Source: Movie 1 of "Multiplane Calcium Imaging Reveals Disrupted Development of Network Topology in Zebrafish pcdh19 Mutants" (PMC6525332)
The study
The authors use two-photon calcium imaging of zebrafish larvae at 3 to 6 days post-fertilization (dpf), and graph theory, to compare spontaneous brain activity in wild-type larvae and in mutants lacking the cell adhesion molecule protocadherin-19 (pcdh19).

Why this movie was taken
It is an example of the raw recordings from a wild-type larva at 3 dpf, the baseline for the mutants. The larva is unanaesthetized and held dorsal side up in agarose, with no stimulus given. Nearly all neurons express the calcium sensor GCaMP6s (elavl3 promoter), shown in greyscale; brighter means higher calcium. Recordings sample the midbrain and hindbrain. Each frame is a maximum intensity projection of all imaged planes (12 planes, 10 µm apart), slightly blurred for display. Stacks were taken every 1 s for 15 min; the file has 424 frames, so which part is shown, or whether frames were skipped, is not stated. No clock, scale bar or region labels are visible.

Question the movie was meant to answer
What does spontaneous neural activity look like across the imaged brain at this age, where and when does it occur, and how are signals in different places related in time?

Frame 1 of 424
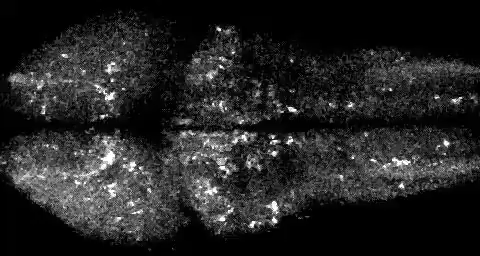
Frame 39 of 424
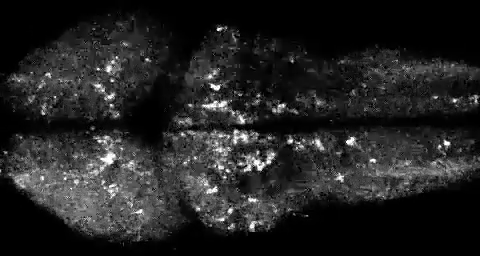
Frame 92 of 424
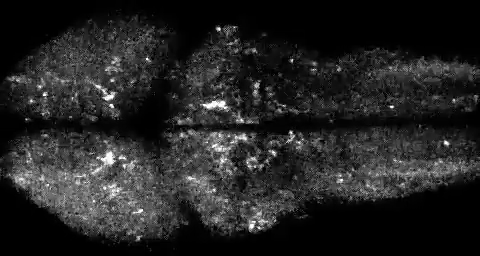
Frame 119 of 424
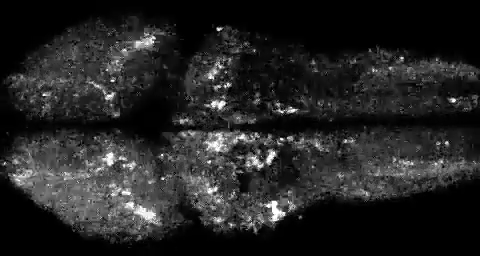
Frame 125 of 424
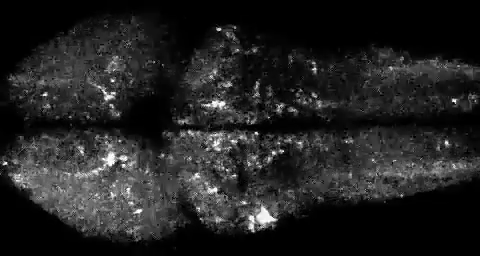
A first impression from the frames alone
Sustained left–right antiphase rhythm in the medial hindbrain already present at 3 dpf. Frames: the band is strong at 37–39, 119–121, 146, 201, 242, 303, 351, 387 and 411, when the streaks are weak or silent. The reverse holds near 133, 225, 291, 315, 339 and 397–399. The notes record correlation −0.73 and same-side peaks about 16 frames apart. Established: older larvae have an anterior hindbrain oscillator that biases turning and paces gaze (PMC4841782, PMC5608914). Inference: this is an early form of that circuit, running in a restrained larva without a stimulus. A functioning left–right switch this early would say which part of network architecture matures first, and it would be a clean readout for pcdh19 comparisons.

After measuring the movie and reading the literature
Left-right seesaw in the 3-day zebrafish hindbrain
In a three-day-old zebrafish larva, two mirror-image groups of nerve cells in the front hindbrain take turns being active, irregularly rather than like a clock, much as the known left-right turning and gaze switch does in older larvae; one pcdh19 mutant of the same age shows the same thing.

What cannot be tested here comes first: there is no atlas, single-plane data, eye or tail record, and only two larvae, one per genotype. Naming the circuit is therefore inference.

Older zebrafish larvae choose swim direction and shift gaze with a small anterior hindbrain circuit, the ARTR or hindbrain oscillator, whose left and right clusters are active in turn; the accounts I could date used 5-7 dpf fish. The first reader proposed that this 3 dpf movie already shows it.

The alternation is real in 2 of 2 larvae. In the wild type, band and streaks correlate at -0.76 raw and -0.81 smoothed, with no lag; 0 of 385 circular shifts come near. The sides are never high together in 424 frames, where independence predicts about 11%. Mirror-image places usually rise together (median +0.31), and this pair is the most negative in that brain. Chosen in one half of the movie, it holds in the other, at -0.79 and -0.84. Image motion does not explain it. The same ROIs, unchanged, give -0.85 in the mutant.

A seed map shows four clusters, a medial and a lateral one on each side, which is the published ARTR layout. Several measurements are less tidy. Medial clusters oppose each other weakly (-0.51, -0.32). Only 11 of 19 and 10 of 14 active spots there pass their own shift test. In the mutant a more forward pair is marginally more negative.

Two parts of the reading need trimming. "Rhythm" is too strong: cycles are near 17.5 frames, but dwell times vary widely and no autocorrelation peak exceeds shuffled dwells. Stochastic switching, as described for older fish, fits better. And the mutant alternates as strongly, so use as a pcdh19 readout is untested.

All nine figures of the source paper were opened; none plots this alternation. The text names the ARTR only as a site of pcdh19 expression.

A second antiphase pair lies further forward (-0.70 and -0.86), with no detectable coupling to the first, though the mutant comes close to the limit. It sits near the later heading network, but I found no ring or rotation.

Verdict: an earlier case of a known circuit. What is new is timing, left-right exclusion by 3 dpf in these two fish. Imaging 2-6 dpf wild types with eye and tail tracking and atlas registration would decide it.

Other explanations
1) Another oculomotor or motor population (abducens, integrator, saccade cells): ~15%. For: these can alternate too, eyes were not recorded, no atlas. Against: far-forward position and paired medial/lateral clusters fit the ARTR description.
2) Motion, tilt or focus: <2%. Shifts <=0.8 px, uncorrelated; tilt would not select compact clusters.
3) Display scaling, projection or compression: <2%. Ordinary mirror pairs are positive, +0.31; global regression leaves -0.81. Single planes not available.
4) ROI choice or chance: <1%. Half-to-half held-out values -0.79 and -0.84; Movie 1 ROIs work unchanged in Movie 2.
5) Movement-evoked feedback contributes: ~15%, not excluded (larva unparalysed). This concerns the drive, not the identity.

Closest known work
Nearest opened: PMC4841782 (Dunn 2016): ARTR, medial and lateral cluster pairs, antiphasic, stochastic switching, tied to turn direction. Same layout and dynamics; fictive-swim fish were 5-7 dpf. 
PMC5608914 (Wolf 2017, passages): four stripes in rh 2-3 alternating with eyes fixed, ~20 s, pacing saccades. Same pattern; imaged age not found in the text read.
PMC10171858 (opened): ARTR alternation, 5-7 dpf.
PMC8260785 (opened): spontaneous saccades, 7-8 dpf. PMC8209155 (opened): saccade network, 5-7 dpf.
PMC10166860 (opened): rhombomere-1 anticorrelated heading network, functional imaging 7-9 dpf; nearest to the second, forward pair.
PMC12803470: abstract only.
Left as new: the earlier age (3 dpf), its presence in one pcdh19 mutant, and two nearly unrelated antiphase pairs in the same fish. Ten searches found no 3 dpf report, but cover only open titles and abstracts.

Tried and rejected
Motion, global signal, chance and ROI choice as explanations: rejected. Regular oscillation: not supported in either movie (Movie 2 side peak 0.16 against a 95% limit of 0.25). Ring rotation in the forward pair: not supported. Frame interval from calcium decay (half-decay median 1.5 and 1.3 frames): undecided. Slower mutant alternation as a phenotype: 1 against 1, not claimed.

